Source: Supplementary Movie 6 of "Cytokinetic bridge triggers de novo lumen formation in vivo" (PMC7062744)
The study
The authors film Kupffer's vesicle (KV), a small organ of the zebrafish embryo whose cells gather into a rosette and later surround a fluid-filled lumen. They ask how cell division, and the cytokinetic bridge that links two daughter cells after mitosis, relate to building this organ. The midbody is a protein-rich structure within that bridge.

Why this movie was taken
It is live imaging of KV in an embryo with no drug or laser treatment mentioned, covering the period around lumen formation. Left panel: membranes of KV cells (Sox17:GFP-CAAX, magenta). Centre: MKLP1-mKate (cyan), a midbody marker that is also used to view the dividing cell. Right: merge. Expression from injected mRNA can be mosaic in zebrafish, so not every cell need be cyan. The printed clock runs from 34 to 94 min over 31 frames, about 2 min apart; its zero point is not stated. No scale bar is given.

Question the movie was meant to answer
What happens over time to the bridge and midbody between daughter cells, and where are they relative to the rest of KV?

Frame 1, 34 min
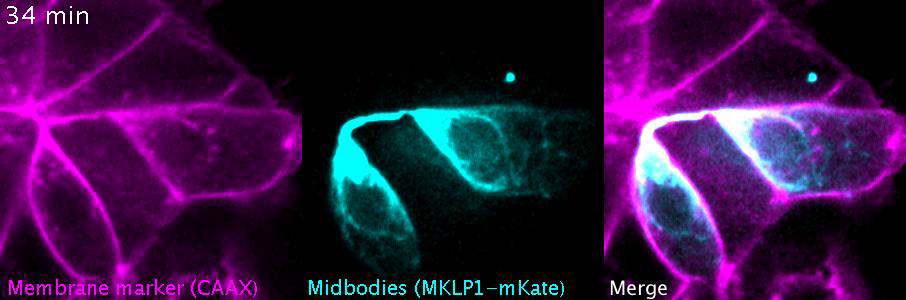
Kupffer's vesicle is the zebrafish left-right organizer. Its precursor cells gather into rosettes, with their apical ends pointing inward, and then open a fluid-filled lumen; from other work, cilia in that lumen drive the flow that helps set left-right asymmetry. Cells also divide while the organ assembles. After the cleavage furrow closes, daughters stay joined by a microtubule-filled bridge. MKLP1, a kinesin-6 motor in centralspindlin, bundles antiparallel microtubules there and helps build the midbody, and abscission later cuts the bridge. The movie asks where this bridge goes, and when it is cut, relative to the forming lumen.

Here the organ is at a rosette stage: wedge-shaped cells taper to a membrane-rich centre, with no lumen resolved in this plane. Two MKLP1-expressing cells, probably sisters, are past furrowing but still connected. Each has a rounded, MKLP1-poor region, probably a re-formed nucleus, surrounded by filaments that are probably microtubules. MKLP1 is concentrated on the side of each cell facing the bridge. The bridge bends past the rosette centre and over the inner end of an intervening, weakly labelled cell, so the sisters are linked although a neighbour separates their bodies. No discrete midbody stands out within the intensely labelled bridge. A separate MKLP1 spot nearby may be a remnant of an earlier division.

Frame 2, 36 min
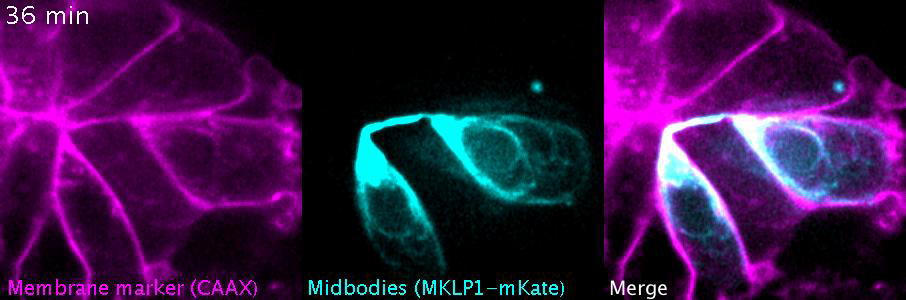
The sisters are still joined, and the bridge is maturing rather than being cut. MKLP1 runs unbroken from one cell to the other over the tip of the unlabelled neighbour. The span looks slightly thinner and straighter, with a sharper corner beside the rosette centre, but it is no longer than before. Tighter microtubule packing as the bridge narrows, or tension from the cells it is wrapped around, could produce this; one two-minute step cannot separate these from a small change of focus. There is still no discrete midbody.

The bridge has moved together with the rosette centre, so this is mostly drift of the tissue rather than travel of the bridge within the organ. In the outer sister, MKLP1 outlines the probable nucleus more clearly and marks filaments reaching toward the outer end, consistent with an interphase microtubule array re-forming. Rounded membrane bulges are clearer at the organ's outer edge, possibly blebs. No lumen is resolved yet.

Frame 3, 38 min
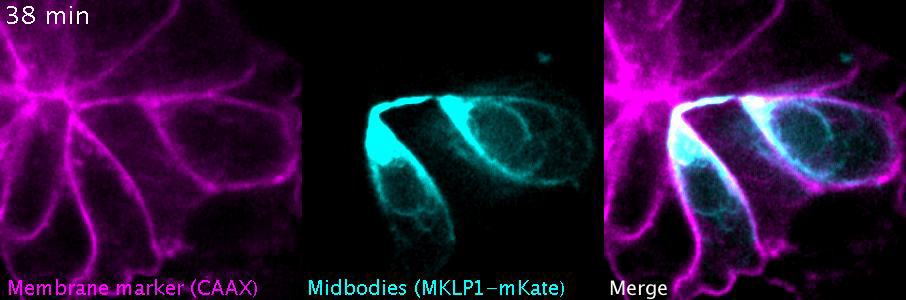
The sisters remain linked, but the bridge is becoming uneven along its length. MKLP1 has weakened at one narrow point where the bridge meets the outer sister; this spot was already pinched two minutes ago and now nearly interrupts the signal. The rest of the span stays intense, and membrane label still crosses the weak point, so this is not evidence of a cut. Local narrowing or loss of bundled microtubules on one side could produce it, and in other cells abscission usually begins beside the midbody rather than through it. The bridge could also simply dip out of focus: the separate MKLP1 spot and the blebs at the outer edge have faded too, which suggests the plane has shifted slightly.

The bridge keeps its length and its bend beside the rosette centre, and both have drifted together with the tissue. The intervening cell still separates the sister bodies, and no lumen is resolved.

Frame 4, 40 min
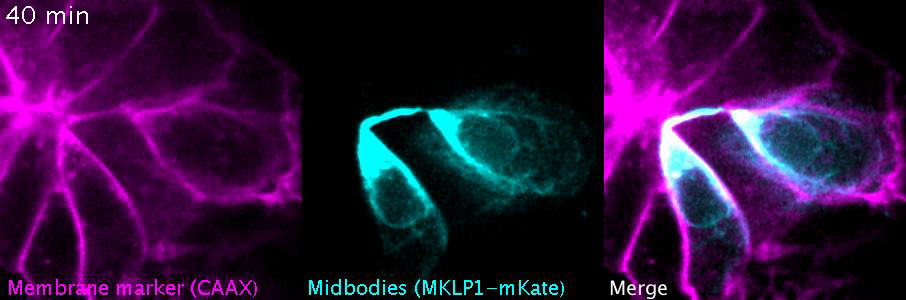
The sisters remain joined, and the weak point beside the outer sister now looks more like a real feature of the bridge. The MKLP1 gap persists and is perhaps slightly wider, while the span on its inner side stays intense. Membrane label still crosses it, so local loss or thinning of bundled microtubules is more likely than completed abscission. The plane has probably shifted again, because the outer sister's edges look more diffuse, yet the gap remains in the same place; that makes a brief dip out of focus less likely.

In the outer sister, fine MKLP1 filaments now spread more widely around the probable nucleus. This fits an interphase microtubule array decorated by abundant MKLP1, although the new plane may simply expose more of it. The inner sister keeps its dense pool toward the rosette centre. The bridge still rounds the intervening cell's inner tip, with no discrete midbody or lumen resolved.

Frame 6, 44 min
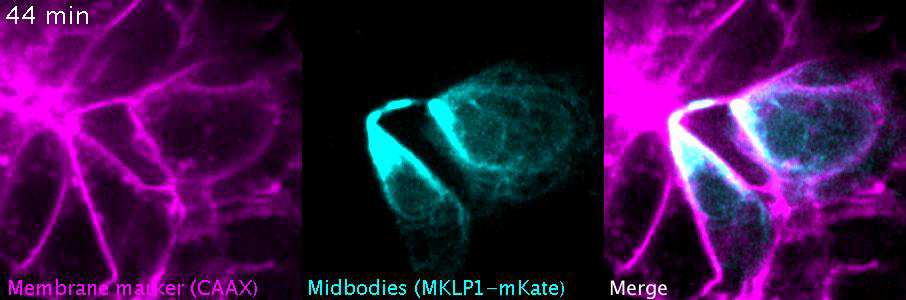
The bridge's MKLP1 is resolving into a short, thick rod, probably the emerging midbody, while the outer sister's apical end starts to close in on the rosette centre. The rod lies partway between the rosette-centre corner and the outer sister. The gap on its outer side opened abruptly between 40 and 42 min and has held since, with only a faint thread of MKLP1 left, and a shallower notch now sets the rod off from the inner sister. Centralspindlin condensing into the midbody while the flanking microtubule bundles thin would explain this. The gap also appears in the study's wider view of this same embryo, which seems to combine more depth, so it is real remodelling rather than a dip out of focus. Membrane label still spans it, although neighbouring cell borders lie along the same line; abscission is not shown.

The distance from the inner sister's dense apical pool to the outer sister has fallen by about a quarter since 40 min, so the bridge now spans a shorter course. The intervening cell appears as a small wedge closed by membrane at its outer end. It may be squeezed at its tip as the sisters approach, but the outer sister's broader profile suggests that a new plane contributes. No lumen is resolved.

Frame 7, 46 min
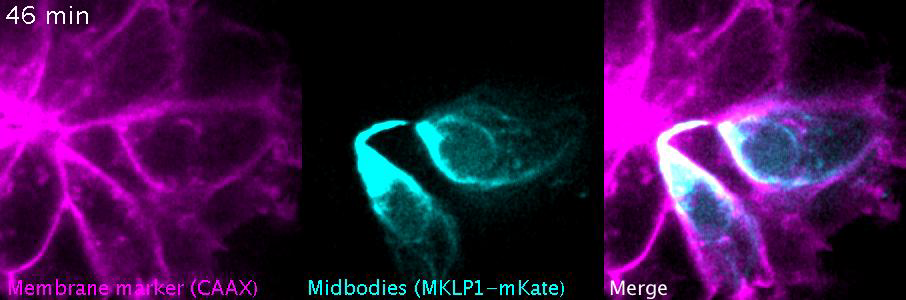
The sisters stay linked and keep drawing together, but the bridge has not moved steadily toward a separate midbody. Its MKLP1 again runs smoothly from the inner sister around the rosette-side corner and tapers toward the outer sister; the notch that set off a short rod has gone. That rod, which I called a probable emerging midbody, may therefore be only an uneven stretch of the bundle. The gap beside the outer sister remains but has narrowed to about two-thirds of its width. Part of that narrowing probably reflects the outer sister itself, whose apical end has moved a little closer to the rosette centre. A lasting thin point in the microtubule bundle still fits best, with no evidence of abscission.

The plane has probably shifted again: the outer sister's probable nucleus is now sharply ringed by MKLP1, and the membrane that closed the intervening cell's outer end has faded, so that closed end says little about squeezing. The narrowing space between the sisters' apical ends is better evidence that this cell's tip is being confined. The bridge still arches over that tip beside the rosette centre, and no lumen is resolved.

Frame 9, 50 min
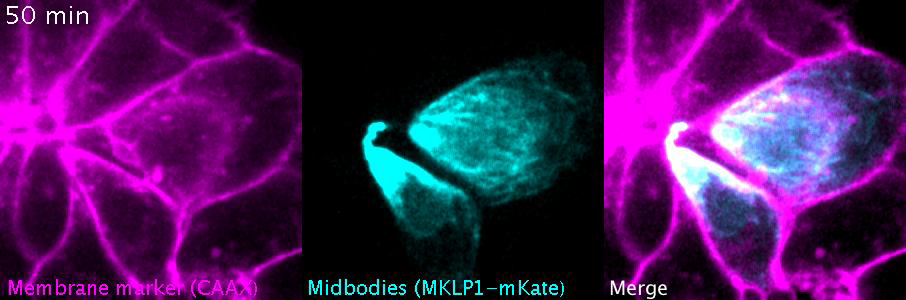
The bridge is collapsing toward the inner sister as the two sisters' apical ends draw rapidly together. Its MKLP1-rich arm first retreated slightly from the outer sister, then shortened to little more than half its 46 min length, leaving a curled stalk with a knobbed tip still joined to the inner sister beside the rosette centre. The knob may be the midbody. Over the same four minutes the distance from the inner sister's dense pool to the outer sister fell by about 40%. Cutting or microtubule disassembly on the old thin side, followed by recoil, would leave the remnant with the inner sister; a bridge that slackens and curls because its two cells approach would look similar.

The study's wider view of this embryo shows the same shortening and approach, so a focus change does not explain them, although the plane has moved within the outer sister, where converging filaments replace the clear nuclear outline. Only a faint haze of MKLP1 still bridges to that sister. Membrane runs along the former path but may belong to adjoining cell borders, so abscission is unproven. The intervening cell is now a thinner sliver. Small dark gaps have appeared within the membrane-rich rosette centre, possibly early lumen openings or simply spaces between apical membranes exposed by the new focus.

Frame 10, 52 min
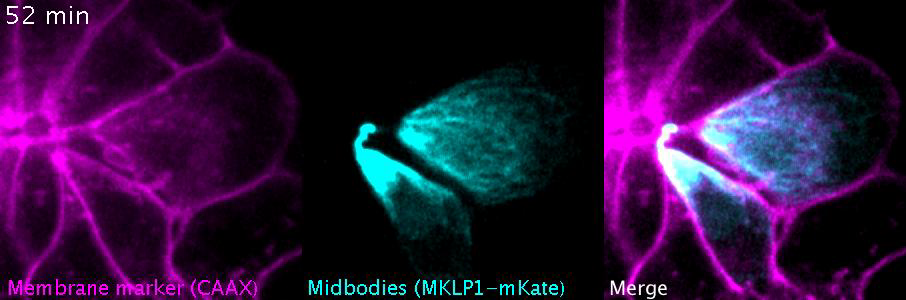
The outer-sister side of the bridge stays empty of MKLP1, so the loss at 50 min was not a one-frame flicker. The inner sister keeps its curled stalk, whose tip is now a rounder knob, more like a compact midbody carried on the bridge remnant. The stalk has not visibly shortened further, and it has drifted with the rosette. If recoil occurred, it was largely over by 50 min. Membrane still lines the former path, so cutting of the membrane remains unproven.

In the outer sister, filaments still fan from the end facing the rosette around a darker region, probably the nucleus. This fits an interphase microtubule array focused toward the apical side, perhaps by a centrosome there. Both labels are dimmer in this cell, so its fainter filaments need not mean disassembly.

At the rosette centre, a small dark spot is now ringed more clearly by membrane, beside the knob. Its persistence modestly favours an early lumen opening, though it is still tiny.

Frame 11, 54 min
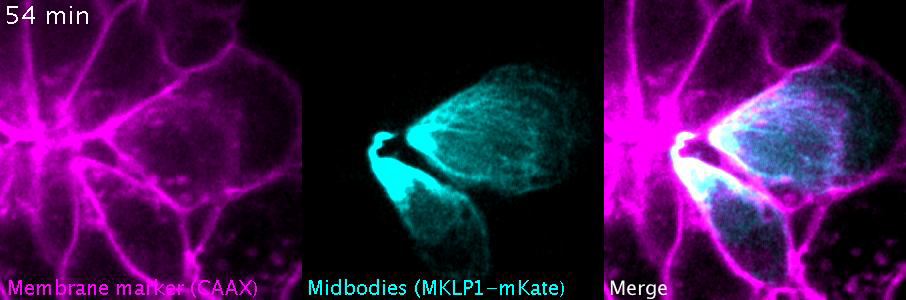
The bridge remnant stays short and curled, so the collapse at 50 min has lasted, but a faint connection to the outer sister is still possible. The inner sister's stalk has kept its length; its tip now ends in a fine taper toward the outer sister instead of a round knob, and the faintest part of the gap is about half as wide, with membrane label across it. The outer sister's apical end has moved closer again, which accounts for part of that narrowing. A thin strand of microtubules or membrane left between the sisters would explain the taper; so would a stub turning in the plane. It therefore does not settle whether the bridge has been cut on this side.

In the outer sister, MKLP1 has become denser at the end facing the rosette and again rings the probable nucleus. Microtubules may be gathering at that apical end, but the returning nuclear outline suggests that the plane has shifted too. The intervening cell again looks like a short wedge beneath the bridge. The membrane-ringed spot at the rosette centre is no longer distinct, which weakens the early-lumen reading.

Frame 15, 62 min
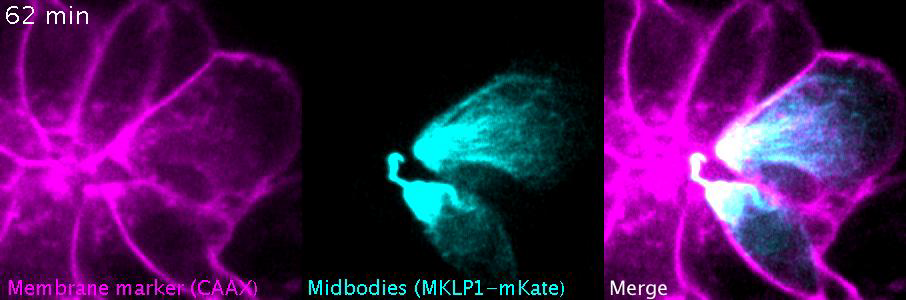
The bridge is probably losing microtubules on its second side, leaving a short MKLP1-rich segment set off from both sisters. The taper reaching toward the outer sister was gone by 56 min, so it lasted only one frame, and the stalk has since kept a blunt or hooked tip and much the same length. Meanwhile its base thinned: slightly notched at 58 min, pinched at 60, and a slender neck at 62, still attached to the inner sister's dense MKLP1 pool. Centralspindlin retained in a midbody-containing segment while the flanking bundle thins would produce this. The gap on the outer side does not widen, probably because the outer sister's apical end keeps moving closer; membrane cutting there is unproven.

The sisters' approach continues although the remnant between them is already curled, so tension along this remnant is unlikely to be what draws them together now. The segment stays at the edge of the membrane-rich rosette centre, so the bridge remains apical. The outer sister's nuclear outline comes and goes, probably with focus, but its dense MKLP1 persists at the rosette-facing end, supporting an apically focused microtubule array. No clear lumen is resolved.

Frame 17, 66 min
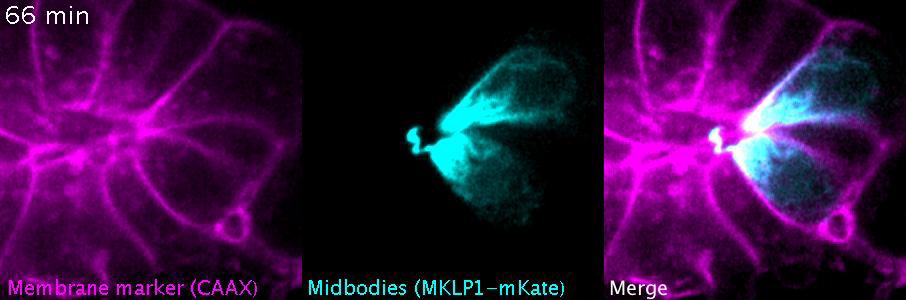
The bridge remnant is crumpling and thinning further at its base, and the sisters' apical ends have now met in projection at the rosette centre, the end of an approach that began more than 20 min ago. The MKLP1-rich segment barely changed at 64 min, when the two dense pools first ran together, but by 66 it has buckled into a zigzag with a rounder tip, joined to the inner sister by only a faint thread. A bridge pulled taut between two cells should stay straight, so this one is no longer under tension. Release from the outer sister would slacken it, but so would the meeting of the two cells, and the crumpling alone cannot tell these apart. The knob may be the midbody, though a twisted bundle seen end-on would look similar. Membrane cutting remains unproven.

The intervening cell tapers to a fine point between the pools, consistent with narrowing of the apical ends. Altered cell outlines show a focus shift at this step, but the earlier approach does not depend on it.

At the centre, membranes now flank a dim, elongated slit, a better candidate for the opening lumen than the earlier dark spot. The segment lies at its edge, so the midbody region is probably apical, beside the future lumen.

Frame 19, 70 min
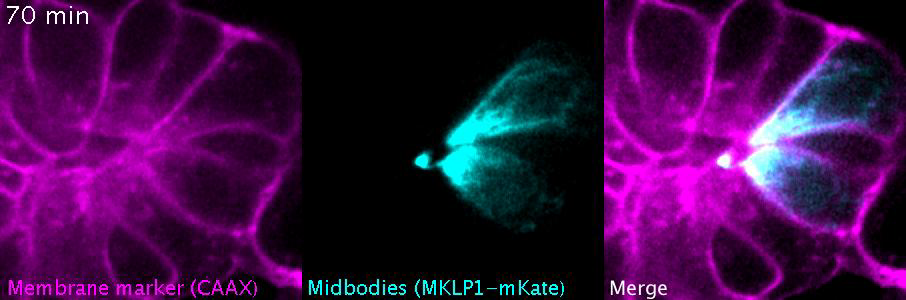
The bridge remnant has condensed into a compact body that is probably the midbody, now tethered to the inner sister by only a hair-thin MKLP1 thread. The zigzag had already collapsed into a teardrop on a short neck by 68 min; by 70 the body is slightly smaller and rounder, and its neck thinner. Loss of the flanking microtubules, leaving centralspindlin in the dense midbody core, would explain this. Two successive frames with a compact shape make a twisted bundle seen end-on less likely, though not excluded. No MKLP1 reaches from the body to the outer sister, which fits separation on that side, but membrane cutting is unproven on either.

The midbody stays at the membrane-rich apical centre, beside a small dark gap. That gap is shorter than the slit at 66 min and cell outlines have changed with focus, so lumen expansion is not shown. A fine line now separates the sisters' dense apical pools, so their earlier contact was at least partly overlap in projection.

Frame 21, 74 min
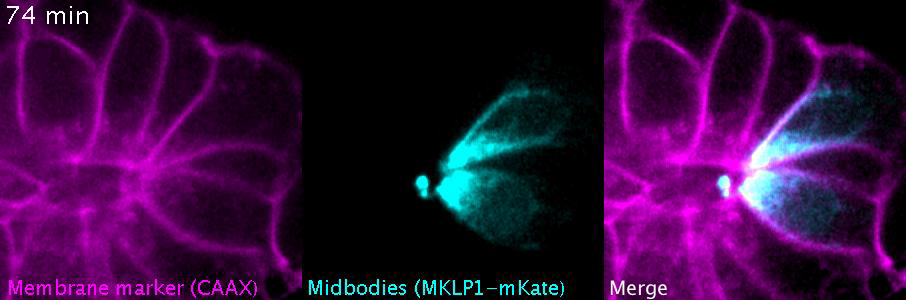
The probable midbody now hangs from the inner sister by only a very faint MKLP1 link, at the organ's apical centre. The tether was barely detectable at 72 min beside a round body; by 74 the body and the inner sister's dense pool look separate at normal brightness, but a weak strand still runs from the body's smaller end to that pool, clearly above the space beside it. Most microtubules of this second arm have therefore probably gone, while a thin connection remains. Blur between two bright objects so close together may add to it. Abscission on both sides is plausible soon but is not shown. The body has also become two-lobed, perhaps because a stub of the old tether forms its smaller lobe, or because it has turned and shows another side.

The dark space at the rosette centre has grown over both steps and is now bordered by a continuous membrane along one side, making it the best candidate yet for the opening lumen. The midbody sits at its edge or within it. Changed cell outlines mean that focus may contribute to the apparent growth.

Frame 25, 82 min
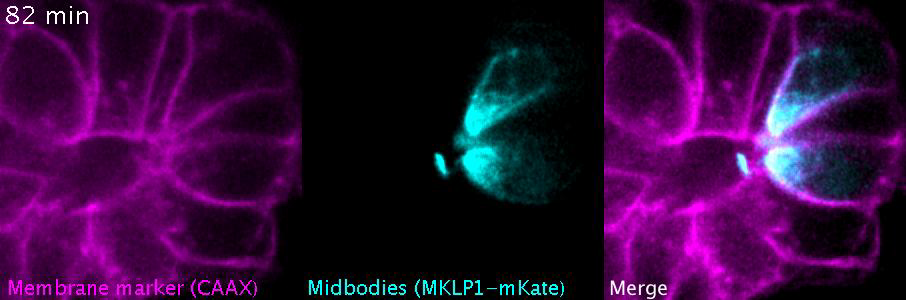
Kupffer's vesicle is now opening its lumen, and the probable midbody is moving away from the sisters' apical ends into its margin. The dark space fluctuates between frames as focus shifts, but it is larger at 78 and 82 min than at 74, and larger at 80 than at 76, so real expansion is likely. By 82 min a smooth, domed membrane bounds one side, consistent with joined apical surfaces pushed apart by fluid; in other work, CFTR-dependent chloride and fluid secretion expands this lumen (PMC10212091).

The space between the midbody and the sisters' MKLP1 pools about doubles, mostly between 78 and 82 min, from less than half the midbody's length to more than two-thirds of it. The pools are still bright, so this is not simply their fading. A very faint MKLP1 strand still spans the widened space at 82 min, from the midbody's narrow end to the inner sister, and that end lies against apical membrane. The midbody therefore probably remains tethered there, and abscission remains unproven. It alternates between a two-lobed body and a compact rod as it turns or focus changes, so the lobes may reflect viewing angle as much as a stub.

The sisters keep their dense apical MKLP1 pools, with the intervening cell still between them.

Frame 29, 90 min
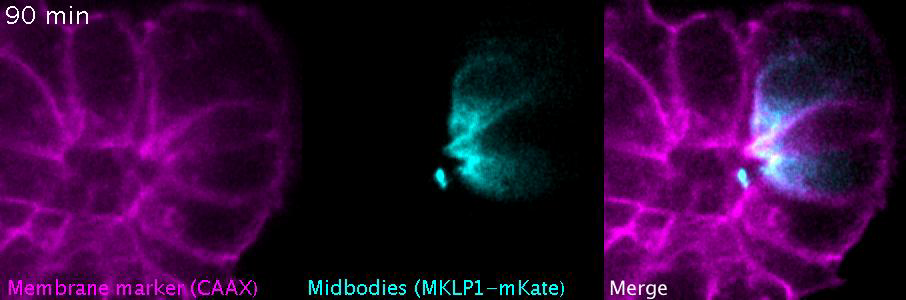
Kupffer's vesicle now keeps an enclosed lumen, although it has not clearly grown over these eight minutes. The dark space looks small and hazy at 86 min, reopens at 88, and by 90 is a polygon bounded by membrane on nearly all sides, somewhat smaller than at 82. These swings follow changes in cell outlines, so focus probably causes much of them; the recurring apical border supports a real cavity.

The probable midbody stays in the lumen's margin, still set off from the sisters' MKLP1 pools by a space comparable to its own length, and from 88 min that space looks dark like the lumen. It turns and changes outline, but at 88 and 90 its narrow end points to the same membrane corner, which suggests tethering rather than free drift. A trace of MKLP1 still runs from that side toward the inner sister, only just above background, and a membrane connection could be invisible here.

Both sisters' apical MKLP1 pools become dimmer and more diffuse. The wider view of this embryo shows the same trend, so focus alone does not explain it; bleaching or loss of MKLP1 from these pools could. The midbody still looks bright, but its signal is at the top of the display range, so it cannot show whether it is fading too. The intervening cell still separates the sisters.

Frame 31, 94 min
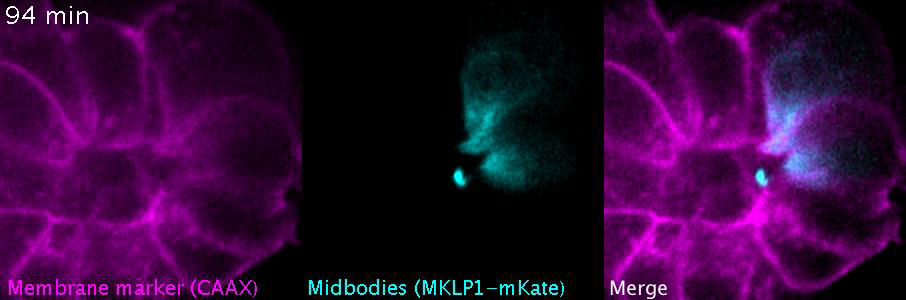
Kupffer's vesicle ends the movie with its most open lumen so far, and the probable midbody persists at its margin with dark space now on both sides of it. The cavity is largest at 92 min, with membrane around nearly all of it, and hazier on the sisters' side at 94. It still swings with focus, but both its large and its small appearances have grown since 78 min, so net expansion is likely.

At 92 the midbody's narrow end forms a hooked tail pointing toward the inner sister's apical membrane, and a faint, thin strand of MKLP1 continues from it across the dark space; by 94 only a short stub and a barely detectable trace remain. A thin tether was therefore probably still present at 92, and final abscission is not shown. The midbody has nevertheless been set apart from both sisters' pools, touching membrane only near its tail, so it projects into the lumen or a pocket beside it. A tether would explain why it turns but does not drift away.

The sisters' apical pools separate in this plane and are much dimmer at 94. The intervening cell's border with the inner sister is no longer resolved, so its position between them cannot be confirmed here.

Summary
Kupffer's vesicle forms when its precursor cells gather apical ends into a rosette and open a lumen there. This movie follows two MKLP1-expressing cells doing this while still joined by a cytokinetic bridge; the study's wider movie of the same embryo shows one cell dividing into these sisters near the clock's zero. At 34 min the bridge, rich in MKLP1 and probably microtubules, arches beside the rosette centre over the apical tip of a neighbour lying between the sisters. From 38 min MKLP1 thins near the outer sister. From about 42 min the sisters' apical ends draw together, reaching about a third of their earlier distance by 54 min and meeting in projection at 64. During this approach the bridge shortens abruptly into a curled stalk on the inner sister (46–50 min). The inner side then narrows (58–62 min), and the remaining segment crumples (66 min) and compacts into a probable midbody (68–70 min). A faint MKLP1 strand to the inner sister weakens but is still detectable at 92 min. A dark apical space, tentative at 66–74 min, becomes a membrane-bordered lumen by 82–94 min, and the midbody moves away from the sisters into its margin. In other work, CFTR-driven secretion is needed to expand this lumen rather than to form it (PMC10212091).

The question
The movie answers this partly. Position is the clearer part: the bridge runs beside the membrane-rich rosette centre (34, 44, 54 min), the probable midbody stays there (70 min), the space between it and the sisters doubles as the lumen opens (78–82 min), and it ends in the lumen's margin with dark space on both sides (92–94 min). The bridge's fate is less certain. It shortens from a long arch to a compact body, losing MKLP1 first toward the outer sister and then, incompletely, toward the inner one. Membrane scission is not resolved, and the faint strand suggests a lingering tether. One unperturbed sister pair cannot show whether the bridge helps build the lumen; in the study's ablation movie, an embryo with its bridge cut still had no lumen at 216 min, whereas the control had one by 48 min.

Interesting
1. The bridge arms lose MKLP1 one after the other: the inner side starts to narrow about 10 min after the outer side collapses, and the remnant stays with the inner sister. Abscission may be asymmetric, at first leaving one daughter the midbody. I am fairly sure of the order, but not of cutting. Volumetric imaging of microtubules, ESCRT-III and mosaic membrane label in many pairs would test it.

2. The bridge spans a neighbour's apical tip, and the sisters' apical ends then come together over that neighbour. The approach appears in both views of this embryo, so it is not a focus effect. The bridge may help hold or pull the sisters toward a shared apical site early on, but the approach continues after the bridge has curled, so something else, perhaps apical constriction across the rosette, probably completes it. Cutting the bridge by laser before 42 min, with cuts beside it as controls, would test tension and later cell positions.

3. Both sisters keep MKLP1 dense at their apical ends after division, with filaments fanning away. In other work, KV daughter cells move a centrosome toward the bridge before abscission (PMC8933627), and KV cilia begin to form inside the cell before the lumen opens (PMC10212091). An apical centrosome may therefore organise these microtubules as a cilium is delivered to the lumen. I am fairly sure of the pattern, but overexpression could exaggerate it. Endogenously tagged MKLP1 with centrosome, microtubule and cilium markers would test it.

